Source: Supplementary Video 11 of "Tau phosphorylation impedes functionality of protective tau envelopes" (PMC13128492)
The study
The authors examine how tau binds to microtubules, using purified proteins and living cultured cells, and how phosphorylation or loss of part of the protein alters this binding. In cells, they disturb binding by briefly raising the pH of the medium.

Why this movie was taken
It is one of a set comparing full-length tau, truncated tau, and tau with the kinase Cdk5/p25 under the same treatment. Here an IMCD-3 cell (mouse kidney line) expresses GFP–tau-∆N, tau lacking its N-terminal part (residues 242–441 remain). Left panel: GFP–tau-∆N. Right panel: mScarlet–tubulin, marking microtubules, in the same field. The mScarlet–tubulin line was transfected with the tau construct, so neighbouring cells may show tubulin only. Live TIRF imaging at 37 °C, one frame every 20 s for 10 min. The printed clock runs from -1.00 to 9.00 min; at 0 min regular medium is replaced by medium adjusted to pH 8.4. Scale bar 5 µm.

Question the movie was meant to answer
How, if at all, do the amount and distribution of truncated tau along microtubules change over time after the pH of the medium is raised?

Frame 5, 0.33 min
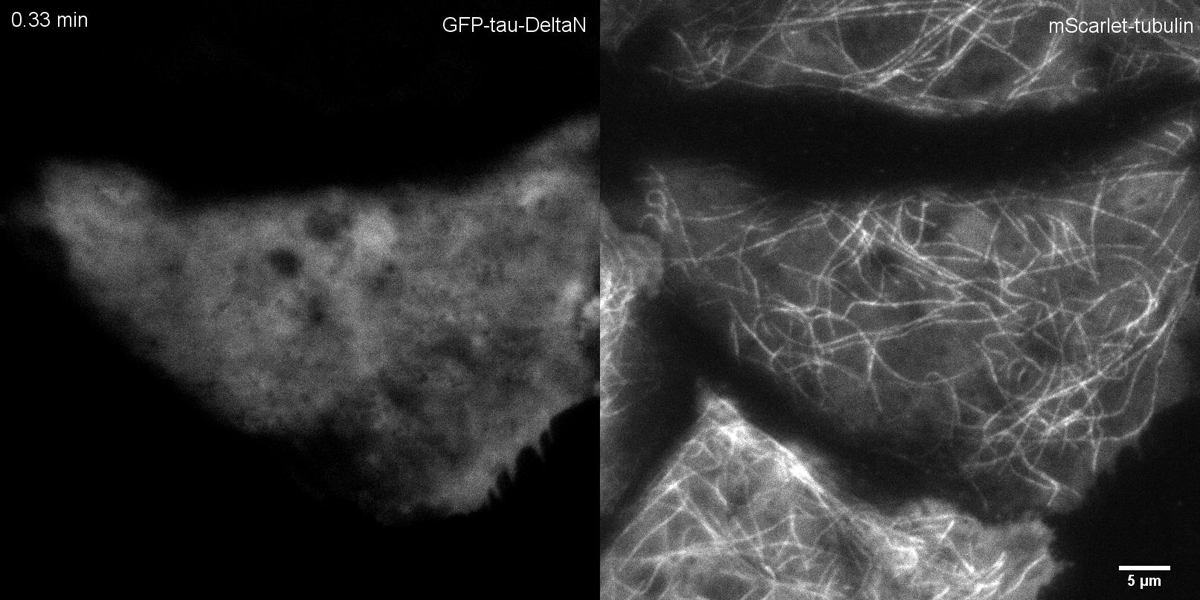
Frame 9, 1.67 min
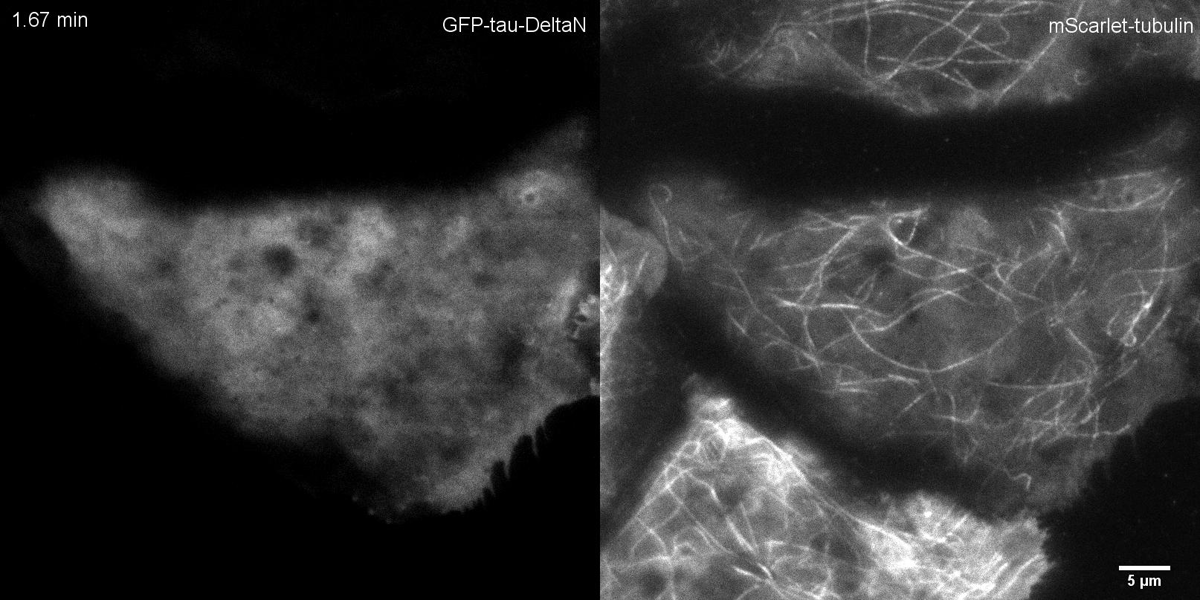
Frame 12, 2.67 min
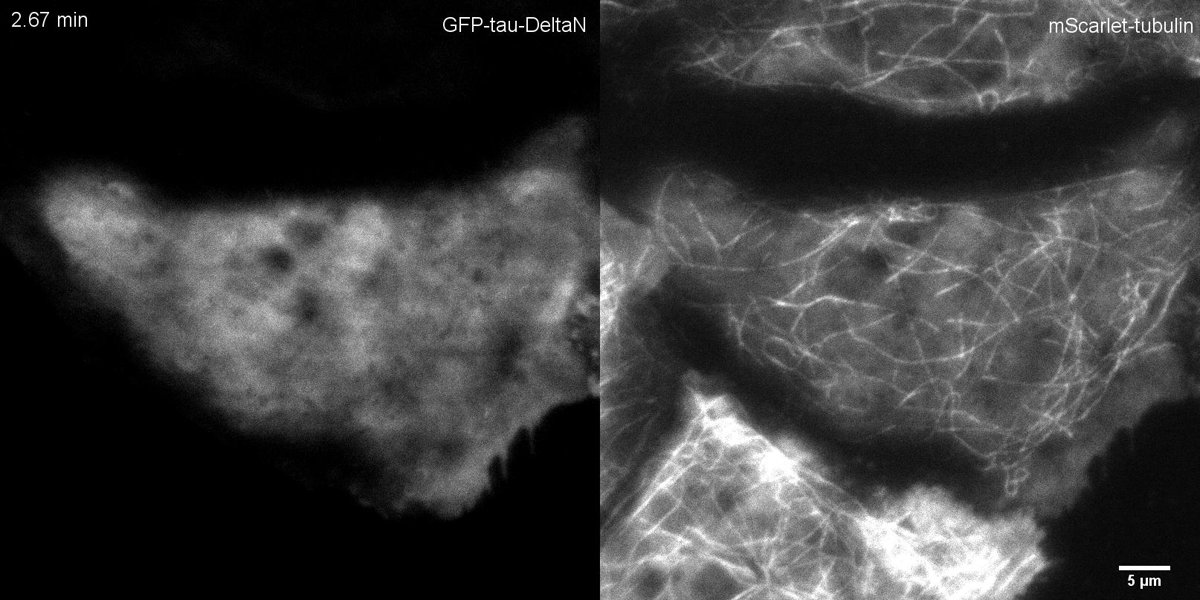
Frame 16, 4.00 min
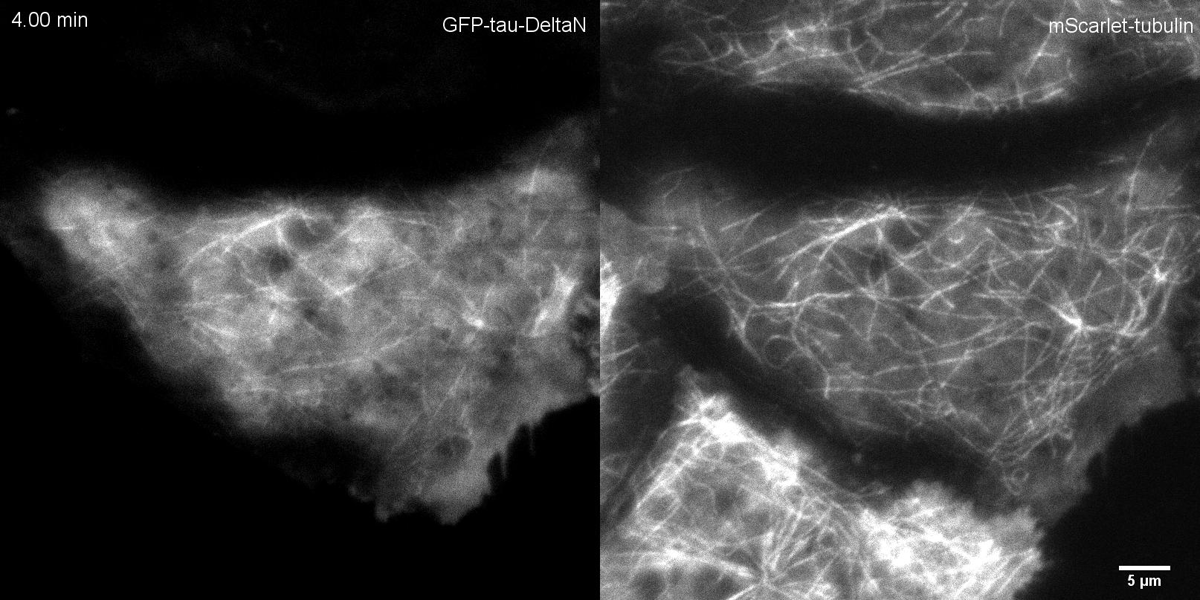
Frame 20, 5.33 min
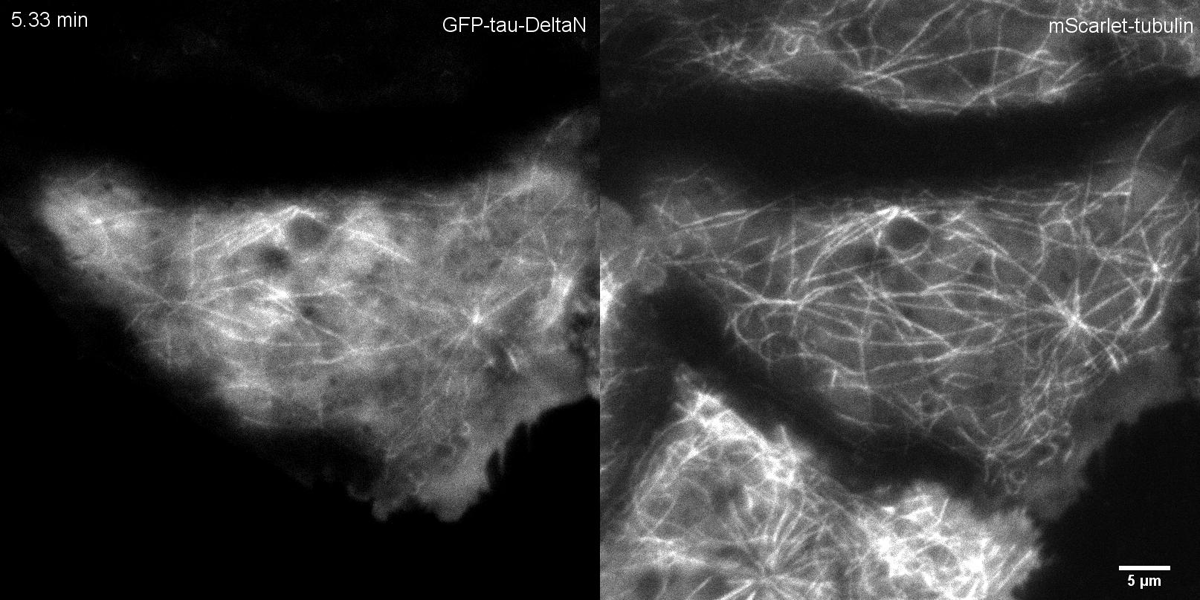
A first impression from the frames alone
Tau stays off for about three minutes, then rebinds although the medium apparently stays alkaline. Seen: no tau on filaments until about frame 14, many decorated filaments by frame 16, then slowing toward a plateau. Lattice was available throughout the lag. Inference: the cell probably restores its cytosolic pH, and a weak binder reappears only once affinity passes a detection threshold, making tau-∆N an unintended reporter of pH recovery. A change in tau modification or in the lattice could also do this.

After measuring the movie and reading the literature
Truncated tau falls off, waits, then rebinds
In one cell given alkaline medium, and more weakly in a dim neighbour in the same dish, shortened tau leaves the microtubules within 20 seconds, stays mostly off for about three minutes and then partly returns; the authors already presume that recovering cell pH drives such rebinding, and nobody measured that pH.

The cause of this rebinding is untested. There is no pH sensor, clamp, bicarbonate block or mock medium change, and only one tau-delta-N pH movie exists. The evidence for a wait is one bright cell and a dim neighbour in one dish.

What is seen is solid for that dish. When medium at pH 8.4 is added, truncated tau leaves the microtubules within one 20 s frame. Tau per unit of tubulin drops to 9% of its start, is still 24% at 3.0 min, passes half-recovery at 3.67 min and levels off near 71%. Nine analysis settings and 4 of 4 regions prefer a sigmoid to a plain exponential. The dim neighbour loses and regains tau on a similar timetable. Filaments are first faintly visible at about frame 14.

Some results cut against the first reader's wording. Binding during the wait is weak, not zero, and one region already reads 0.38 at 2 min. The lattice is visible but not steady: tubulin contrast roughly halves, is lowest near 2.3 min and recovers. Blurring does not imitate the lag, but GFP leak into the tubulin channel is not excluded.

Loss and return occur in 3 of 3 pH movies. The wait of about 3 min is in 1 of 3; full-length tau and tau-Cdk5 come back sooner, from higher floors. With one cell per construct this is not a tested difference.

Reversal of the pH shift is the best explanation, at about 65%. The fragment exchanges in about 2 s in FRAP, so slow binding cannot explain minutes. But the premise that the medium stays alkaline is not secured: it was adjusted with NaOH and held under 5% CO2. Whether the cell or the medium recovers cannot be told.

The source paper already says that tau-delta-N is fully removed and returns uniformly, and attributes rebinding in this assay to presumed recovery of intracellular pH. Fig. 4b shows gradual, partial return with about 37% of the recovery by 2 min, against 19% here, so a lag probably does not hold on average. Fig. 4e leaves tau-delta-N out. Only the delayed shape remains as new, and I give it 12%.

Next test: plot the tau-delta-N trace for the authors' 25 cells; if a delay survives, add a pH sensor and a mock medium change.

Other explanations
1. Medium drifts back to neutral and the cell follows: about 30%, counted inside the 65%. For: 5% CO2 chamber; the two cells in one dish turn up together. Against: nothing direct; other movies are separate dishes.

2. Loss and regrowth of microtubules or a changed lattice: about 17%, possibly contributory. For: tubulin contrast halves and recovers over the same minutes. Against: many bare microtubules in the lag; tau per tubulin lags. The paper's in-cell length check is for control tau right after treatment only.

3. Change in tau phosphorylation or another modification: about 7%. For: partial plateau; Cdk5 slows return in the paper. Against: loss takes under 20 s; not measured.

4. Focus, TIRF depth or channel leak as main cause: about 5%. For: contrast dip, rising diffuse GFP, possible GFP leak into tubulin. Against: tubulin filaments resolve while tau filaments do not; the blur test fails to reproduce it.

5. Volume or ionic change from the medium exchange: about 6%, untested; no mock exchange.

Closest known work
PMC13128492 (opened; source and nearest): same loss, partial return and presumed pH recovery. Left as new: only the delayed, sigmoid shape in one dish.

PMC13619133 (opened at pH passages): cites discontinuous tau in live U-2 OS cells after taxol or elevated pH, crediting Siahaan 2022 and 2026; no recovery kinetics in the passages seen.

PMC10066210 (opened, abstract region only): AE2 chloride/bicarbonate exchange works at high cellular pH; makes pH recovery plausible, not tested in IMCD-3 or with tau.

Recalled only: tau repeat-region histidines sense pH (Charafeddine et al., JBC 2019). PMC6552421, tried from memory, is not in the open collection; searches did not return it.

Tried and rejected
First script failed on a typo. Duplicates and saturation do not explain the lag. Blur as sole cause rejected. Loss of lattice as sole cause disfavoured, since tau per tubulin lags. Strict 'no tau' rejected. Tubulin leak into GFP: none seen in the lower neighbour (GFP 0.02-0.13 at tubulin 120-163), but black level is clipped. GFP leak into tubulin could not be excluded. My earlier use of the upper neighbour as almost GFP-free is corrected: it carries a little tau. Short delays also fit better in the other two movies by most measures, but full-length tau divided by diffuse tau shows no preference (AIC -152.1 against -151.9). Full-length frame 27 has a shifted tubulin panel and was left out of that fit. Searches found no direct pH-recovery measurement in IMCD cells. Could not be run: pH sensor, pH clamp, bicarbonate removal, mock medium change, the other tau-delta-N cells.

